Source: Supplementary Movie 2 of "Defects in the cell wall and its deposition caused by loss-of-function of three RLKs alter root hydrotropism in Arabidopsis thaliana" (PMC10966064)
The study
The authors study how Arabidopsis thaliana root tips respond to moisture gradients (hydrotropism) and osmotic stress, and test what three related receptor-like kinases, ARH1, FEI1 and FEI2, do in these responses, using mutants and overexpression lines.

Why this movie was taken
Gravity can interfere with hydrotropism in Arabidopsis roots, so the authors also examined gravitropism. Four-day-old seedlings of the wild type (Col-0) and of a triple mutant in the three kinase genes (arh1-2 fei1-C fei2-C; the fei2-C allele is thought to be only partly defective) were placed horizontally and imaged. Greyscale images, no fluorescent marker reported. Both roots are in one field, labelled: triple mutant above, Col-0 below, tips pointing left at the start. Gravity direction is not marked but is presumably towards the bottom of the frame. The growth medium for this movie is not stated. Continuous 19-hour session starting immediately after horizontal placement; 270 frames, about 4 min apart if evenly spaced; no printed clock. Scale bar 1 mm.

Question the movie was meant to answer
How do the roots of each genotype grow after being placed horizontally, and do the two genotypes differ?

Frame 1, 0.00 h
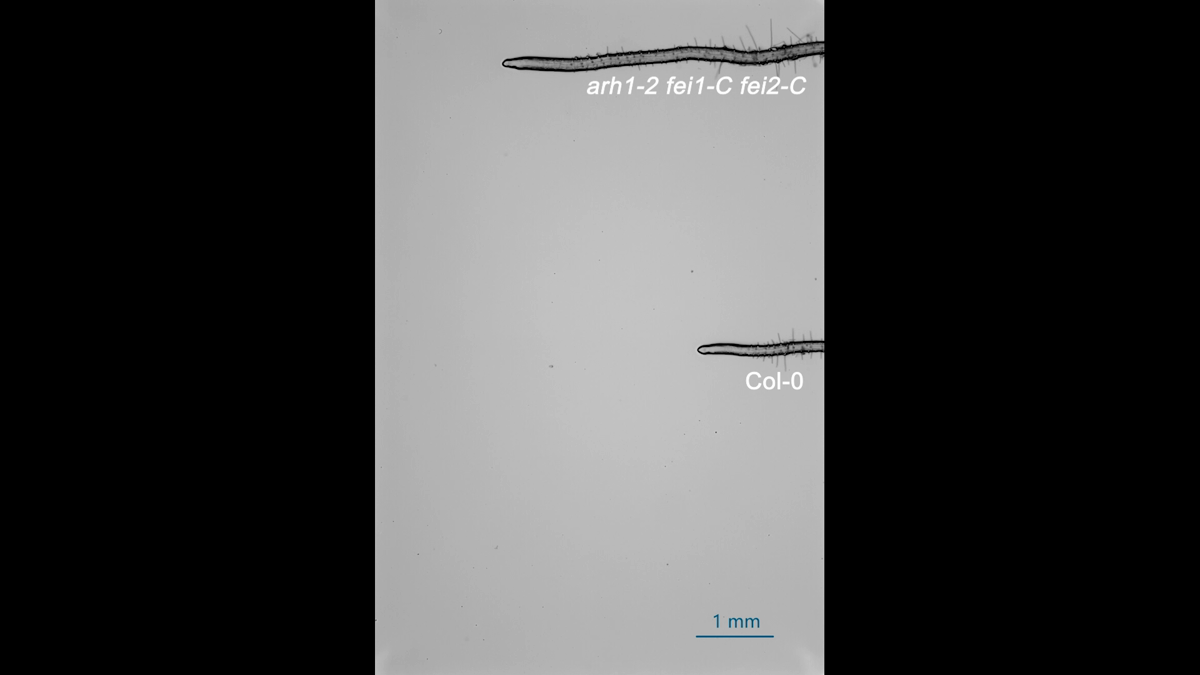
Each root is a growth machine whose sensor and motor sit apart. In Arabidopsis generally, starch-filled amyloplasts in the columella cells of the root cap settle onto the new lower side within minutes of tilting. This redirects PIN auxin transporters, so more auxin flows back along the lower flank. There auxin slows cell expansion in the elongation zone, while the upper flank keeps elongating and the tip curves down. The meristem behind the cap supplies cells, and those that finish elongating differentiate and put out root hairs, so bending is confined to the hairless stretch near the tip.

The experiment asks whether losing ARH1 and FEI1, with FEI2 probably only weakened, alters this response or growth itself. In other work, fei1 fei2 roots make less cellulose and become short and swollen, but only on high salt or sucrose (PMC4032291), so a growth defect is possible though not assured here.

Both roots have only just been turned and show no gravitropic hook: both apices lie within a few degrees of horizontal. The mutant's older root slopes gently downhill toward the tip with shallow waves, but its apex itself is level. The mutant is somewhat thicker, roughly 0.18 mm against 0.15 to 0.16 mm, yet it tapers smoothly without a bulge, and one root each cannot make this a genotype effect. Hairs begin roughly 0.7 to 1 mm behind each tip. Both roots are cut off at the field edge, so their total lengths cannot be compared. Amyloplasts and auxin are not visible here.

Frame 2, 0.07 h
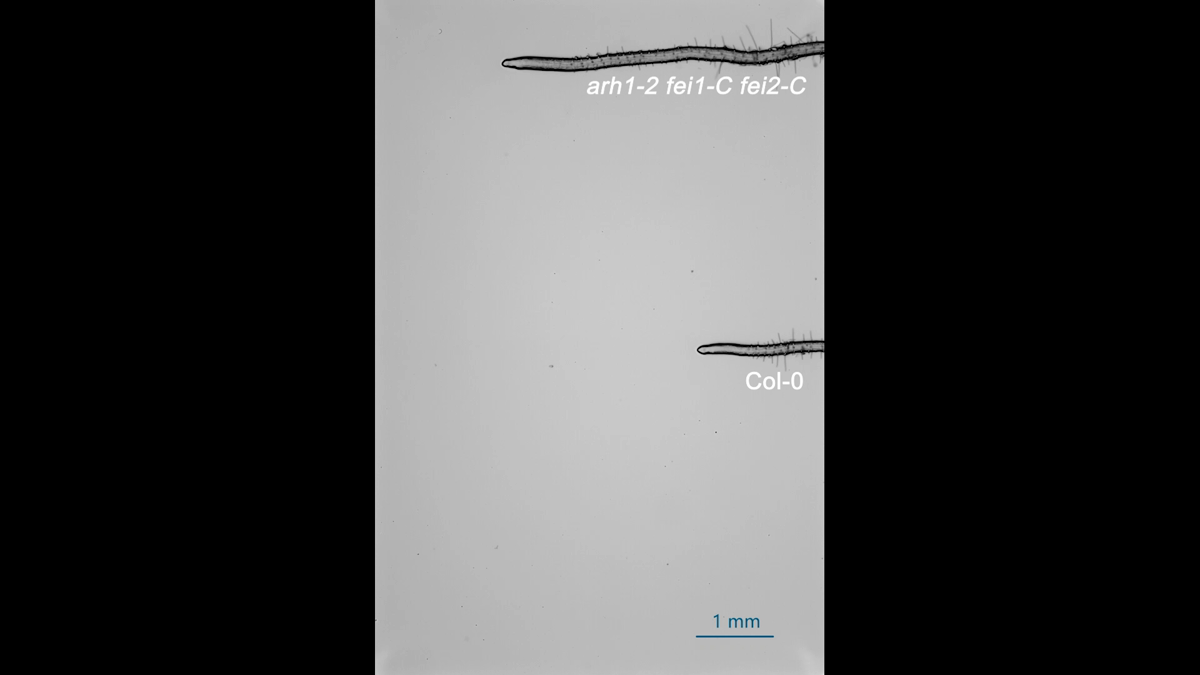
Neither root has visibly grown or bent in these first four minutes: both tips keep their near-horizontal angle, and any advance is too small to separate from frame-to-frame noise. That is expected even for healthy roots. Arabidopsis seedling roots commonly elongate at around 0.1 to 0.3 mm per hour, which would add only about 7 to 20 µm here, roughly one or two pixels at this scale. The stillness therefore says nothing yet about growth rate or about a difference between the genotypes.

Gravity sensing has probably begun in both root caps, since amyloplasts usually start settling within this time. Curvature comes later, because auxin must first become unequal between the flanks and the elongating cells must then build up a measurable difference in length. Nothing in this interval shows whether the mutant carries out those steps normally.

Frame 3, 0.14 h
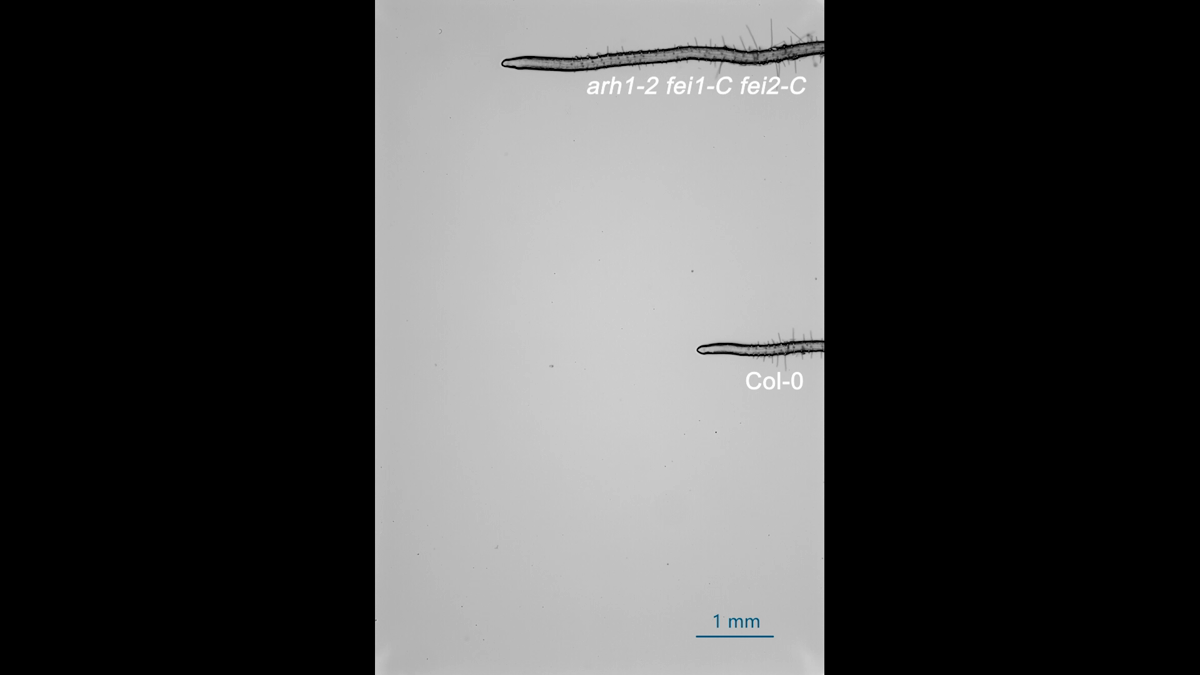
Neither root has visibly begun to bend eight minutes after being turned. Both tips keep their near-horizontal angle, and the hairless stretch behind each tip, where curvature would arise, is as straight as before. Each tip may have advanced by about a pixel (roughly 10 µm). That would fit ordinary elongation, but it is too close to the frame-to-frame noise to give a rate or to separate the genotypes.

In other Arabidopsis work, auxin asymmetry and a rise in cell wall pH along the lower flank can appear within minutes of tilting, and the stiffer, less acidic walls there slow expansion. That signal may be forming now in the wild type, and perhaps in the mutant, but nothing in these unlabelled images reports it. Even once expansion differs between the flanks, it takes time to add up to a visible angle, so a missing bend at this stage is not a sign of defective gravitropism.

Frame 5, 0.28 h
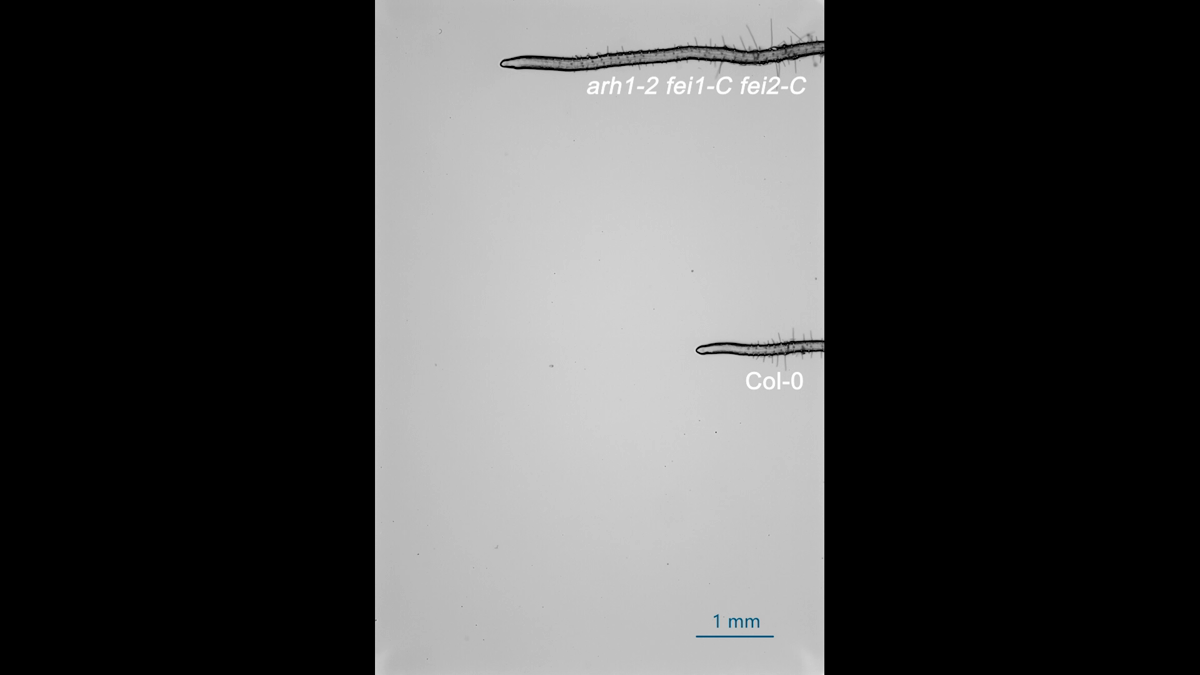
Both roots are now elongating and have probably begun to turn, only about 17 minutes after being laid flat. Each tip has advanced roughly 15 to 20 µm in eight minutes, while the root hairs and older waves behind it hold their positions. The extension therefore comes from the hairless zone near the tip, where cells take up water and their loosened walls yield lengthwise; the mature root is not sliding forward. The implied rate, about 0.1 to 0.15 mm per hour, is ordinary for Arabidopsis seedlings but too coarse over this interval to rank the genotypes. It does suggest that the mutant's elongation machinery is working.

Both apices have also rotated downward by roughly 2 to 3° since the start, and the tips have dropped by less than 10 µm. The change is barely resolvable, but it has the same sign in both roots. In other Arabidopsis work, the lower side becomes more alkaline than the upper within 5 minutes of turning, at about the time bending starts (PMC10414970), so an onset this early is plausible. It would mean that the mutant senses gravity as promptly as the wild type. Auxin and wall pH are not visible here.

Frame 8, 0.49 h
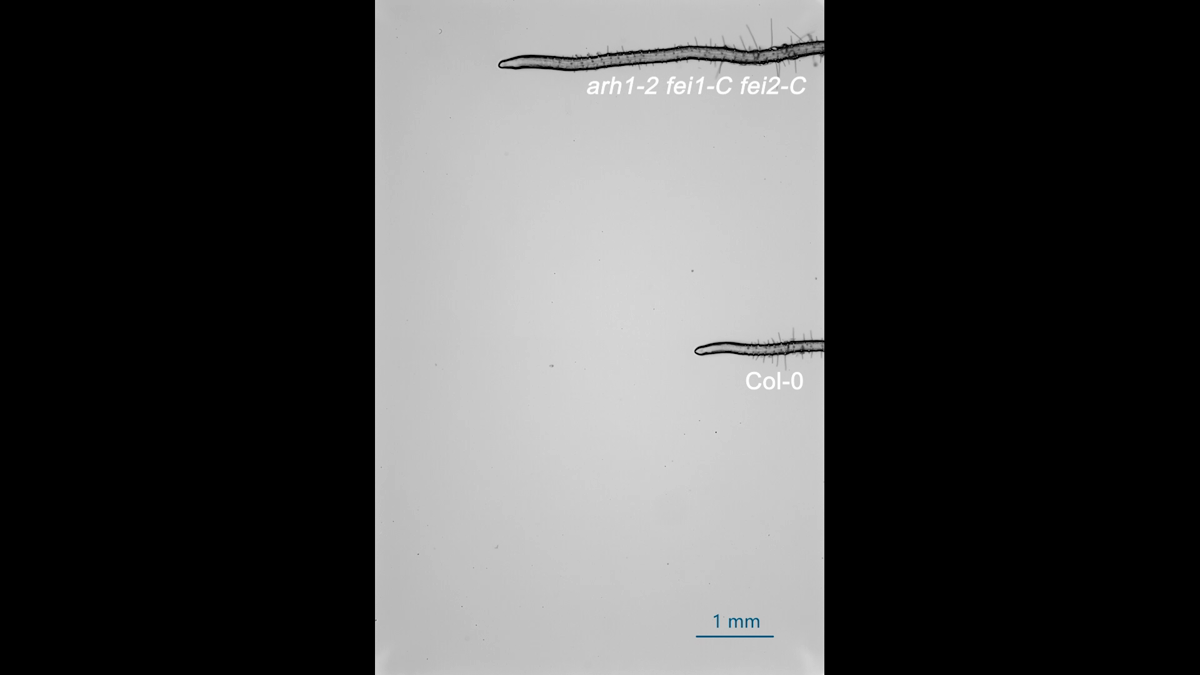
Both roots are now unmistakably starting to bend under gravity, half an hour after being turned. Each tip has advanced only about 20 to 30 µm, yet the apex of both the mutant and Col-0 has tilted down by roughly 6 to 7° since the start, and the tilt is growing steadily. The hair-bearing root behind keeps its shape, so the whole organ is not sagging. This supports gravity pulling toward the bottom of the frame.

The probable cause is auxin accumulating along the lower flank and restraining expansion there while upper-flank cells keep lengthening. The similar size of the bend in both roots means that the mutant senses gravity and starts its response at about the same time as the wild type. Growth of roughly 0.1 to 0.15 mm per hour continues in both, with no resolvable difference between them.

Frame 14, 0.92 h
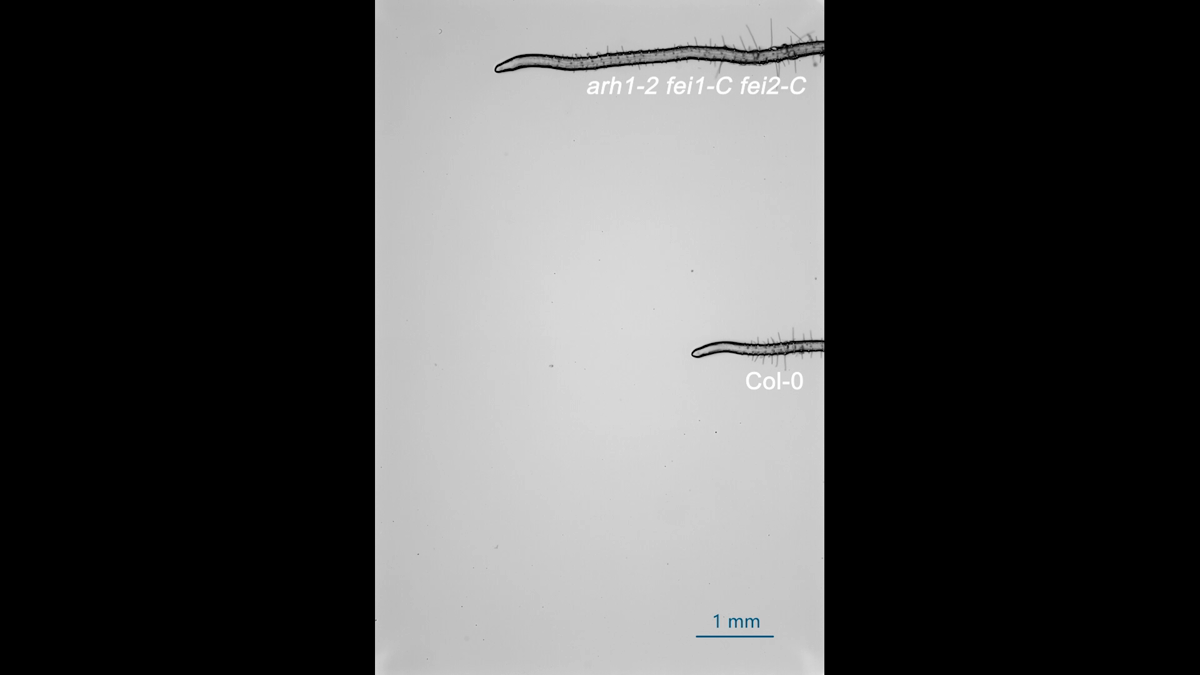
Both roots are bending quickly under gravity: each tip moves downward as well as forward, and the hairless apex slopes by roughly 15 to 18° below horizontal. The turn is built within the last half millimetre, while the hair-bearing root keeps its shape. This is where cells leaving the meristem begin rapid elongation, and where auxin arriving from the cap along the lower flank would be expected to restrain expansion. Upper-flank cells that keep lengthening then push the tip round. The descent is gradual, as expected from accumulating growth differences rather than a sudden turgor movement.

Just behind the downward bend, the tissue bows slightly the other way, rising about 30 µm in the mutant and 20 µm in Col-0. Either the lower flank expands faster at the base of the elongation zone, or the tip pressing on the medium levers the flexible root upward; the movie cannot separate these.

The mutant's tip travels about 80 µm and Col-0's about 60 µm, or roughly 0.2 and 0.15 mm per hour. Their apices started at nearly the same angle, and the mutant's now turns slightly faster, but the gap is small and there is one root per genotype. So far, losing ARH1 and FEI1, with FEI2 probably weakened, has not visibly delayed gravity sensing or the start of bending.

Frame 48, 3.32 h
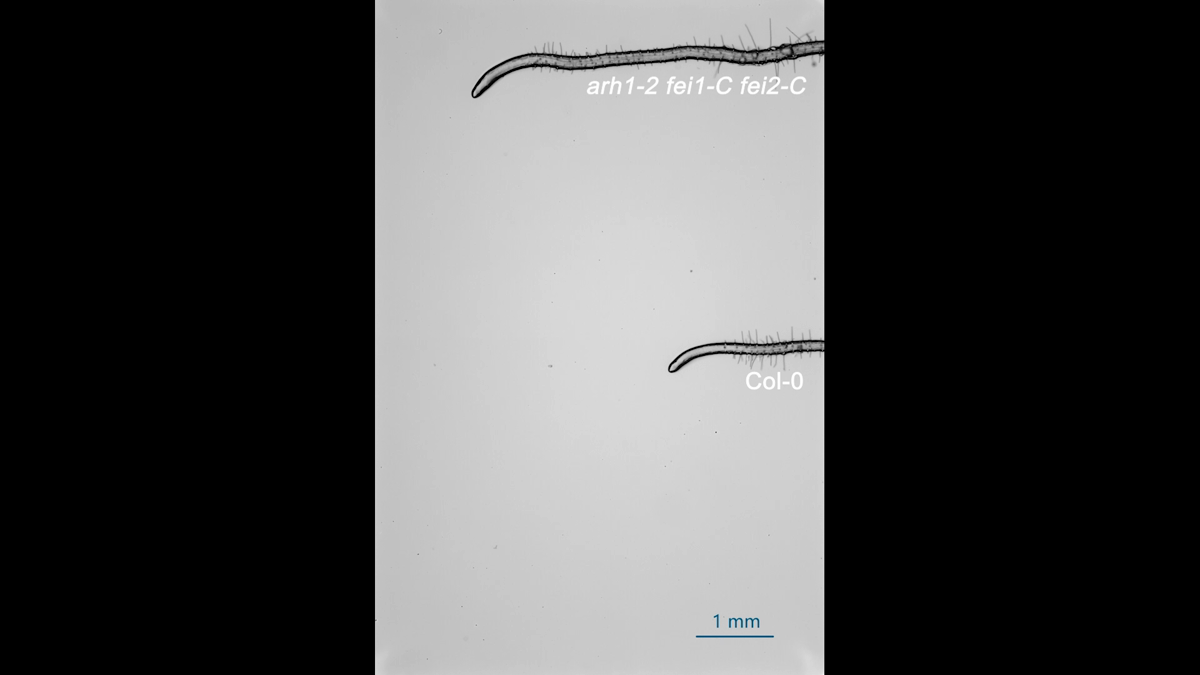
Both roots keep turning by differential growth, and the triple mutant still shows no gravitropic deficit. The fast initial turning lasts until about 1.2 h and then settles to a slower, steady pace: about 9° per hour in the mutant and 6 to 7° per hour in Col-0. The mutant's apex now points roughly 45° below horizontal and Col-0's about 35°. The mutant tip advances about 0.45 mm and Col-0's about 0.35 mm, or roughly 0.19 and 0.15 mm per hour. The faster-growing root is also the faster-turning one, as expected if curvature is built from new length. One root each cannot establish a genotype difference.

In other Arabidopsis work, auxin asymmetry fades as the tip nears about 40° from horizontal. That could contribute later in this interval, but the slowdown begins near 25°, so something else, perhaps adaptation of the early signal, probably starts it. Auxin is not visible here.

New root hairs emerge nearer the tip in both genotypes, and in the mutant they appear on the crest of the bend. Cells there are leaving elongation and differentiating, probably locking curvature into the mature root while growth continues ahead of them.

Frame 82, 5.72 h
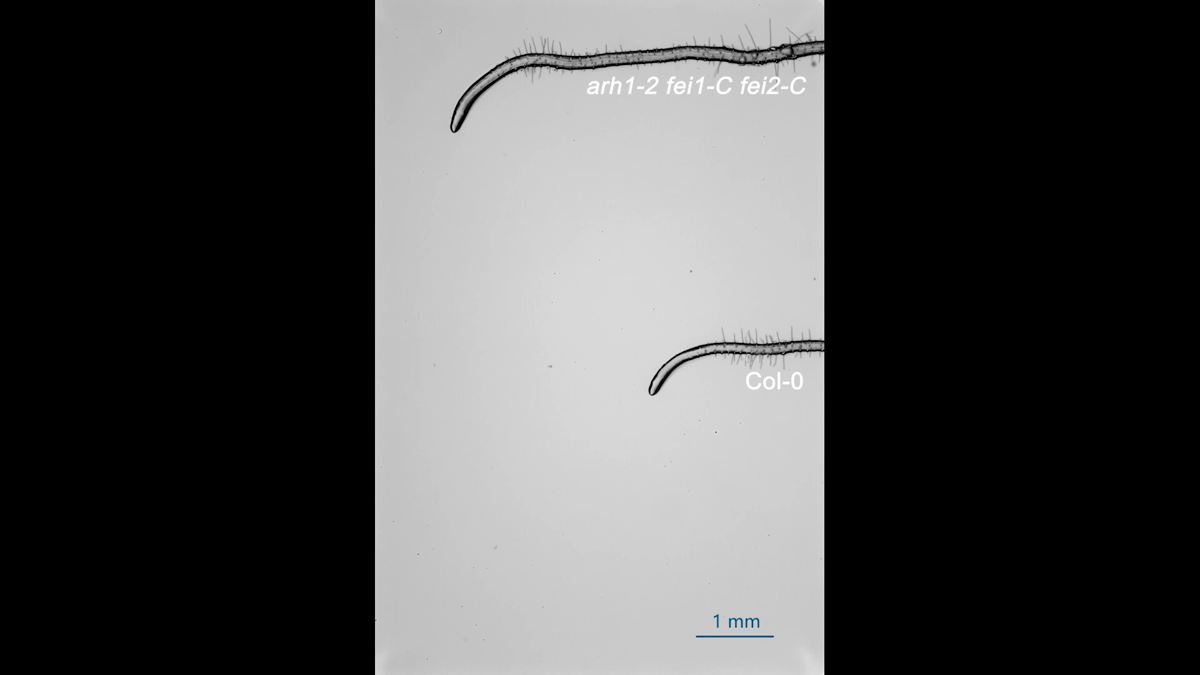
Both roots keep steering downward while older parts of the curve become fixed. The mutant's apex now points roughly 65 to 70° below horizontal and Col-0's about 55 to 60°. Turning is gradual, at about 7 to 10° per hour. The first bend stays in place behind, and root hairs lengthen on and near it, supporting the idea that maturing cells lock in curvature while younger elongating cells ahead add the next increment.

Both roots continue well past 40°, which weakens my earlier suggestion that fading auxin asymmetry at that angle explains the slower turning. Residual auxin asymmetry or a weaker continuing gravity signal could sustain the bend, but neither is visible.

The mutant tip advances about 0.53 mm and Col-0's 0.39 mm, roughly 0.22 and 0.16 mm per hour. The mutant's lead persists, but with one root each it may reflect seedling vigour. The mutant still shows neither impaired bending nor obvious swelling.

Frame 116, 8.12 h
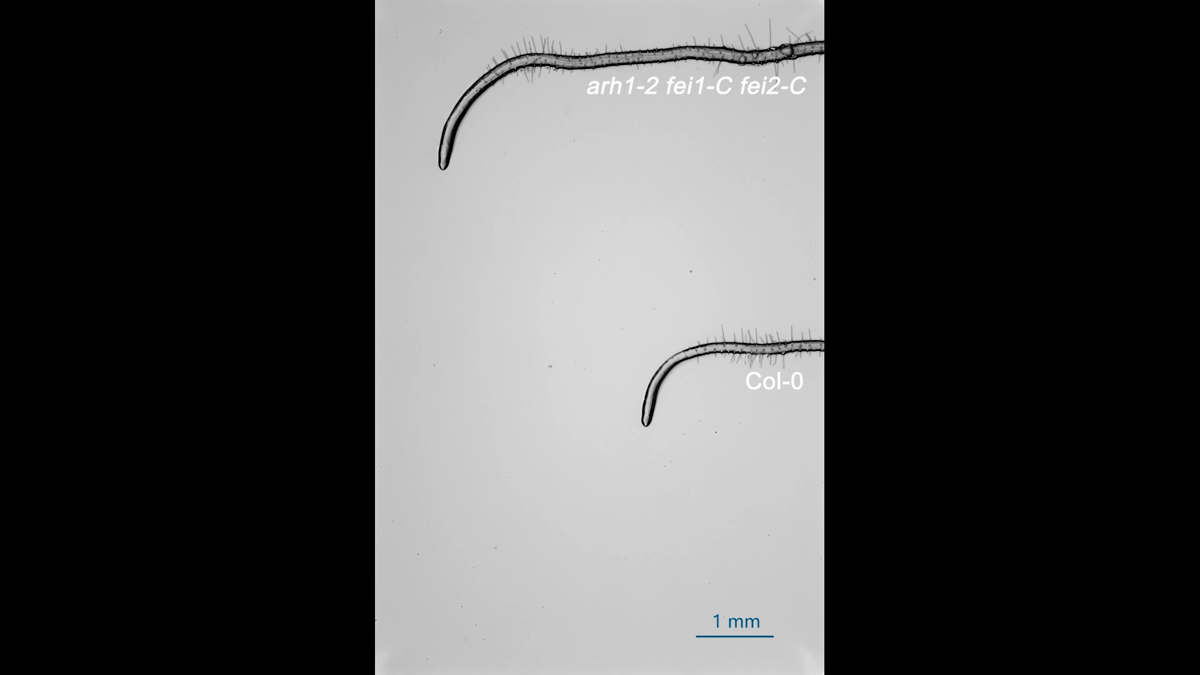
Both roots are approaching vertical, and the wild type has caught up by turning faster. The apices of both now point roughly 80° below horizontal. The mutant's turning has slowed to 5 or 6° per hour, whereas Col-0 speeds up to about 11 or 12° per hour until roughly 7.5 h and only then slows to about 6°. Slowing near vertical would fit a gravity signal that weakens as the remaining tilt shrinks, evening out auxin between the flanks. Col-0's mid-turn acceleration shows that the remaining tilt alone does not set the speed, since it turned more slowly when it was flatter. Auxin is not visible.

Elongation continues through the turn: the mutant tip advances about 0.5 mm and Col-0's 0.43 mm, or roughly 0.21 and 0.18 mm per hour, narrowing the gap. Col-0 has packed a similar angle into less new length, so its bend is tighter. With one root each, that may simply reflect its slower elongation earlier.

Short new hairs reach further around the mutant's bend and onto the start of Col-0's, as maturation follows the advancing tips. The mutant still shows no gravitropic defect.

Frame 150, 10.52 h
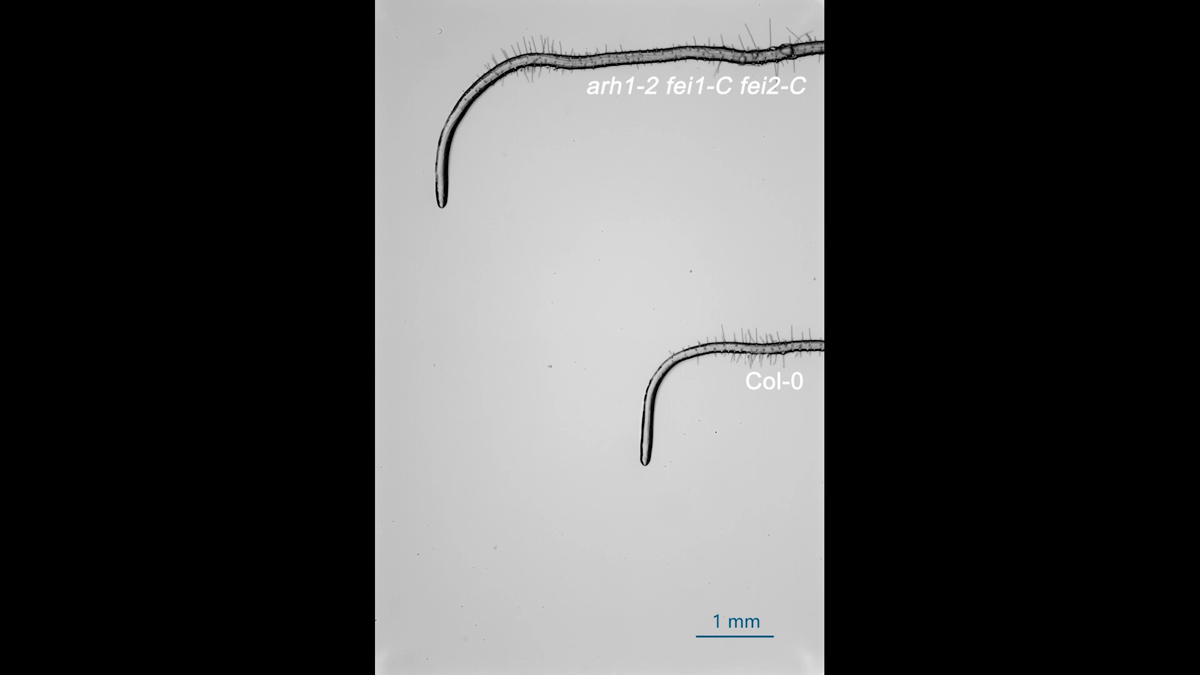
Both roots have essentially reached vertical and switched from turning to straight growth. The mutant's apex, about 80° below horizontal before, now points almost straight down, and Col-0's is within about 5° of it. Each tip descends with almost no sideways drift, extending a straight segment below the fixed bend. The roots therefore stop close to the gravity vector without a clear overshoot. Opposite flanks must now be expanding nearly equally, probably because auxin is again close to symmetric once the amyloplasts rest at the bottom of the columella cells, although neither is visible here.

Elongation continues steadily. The mutant tip advances about 0.49 mm and Col-0's 0.50 mm, both roughly 0.2 mm per hour. The mutant's earlier lead has gone, so it was probably seedling variation or a slower start in Col-0 rather than a stable genotype effect. Tiny hairs emerging on Col-0's bend show its cells maturing there. The mutant completes the reorientation as well as the wild type.

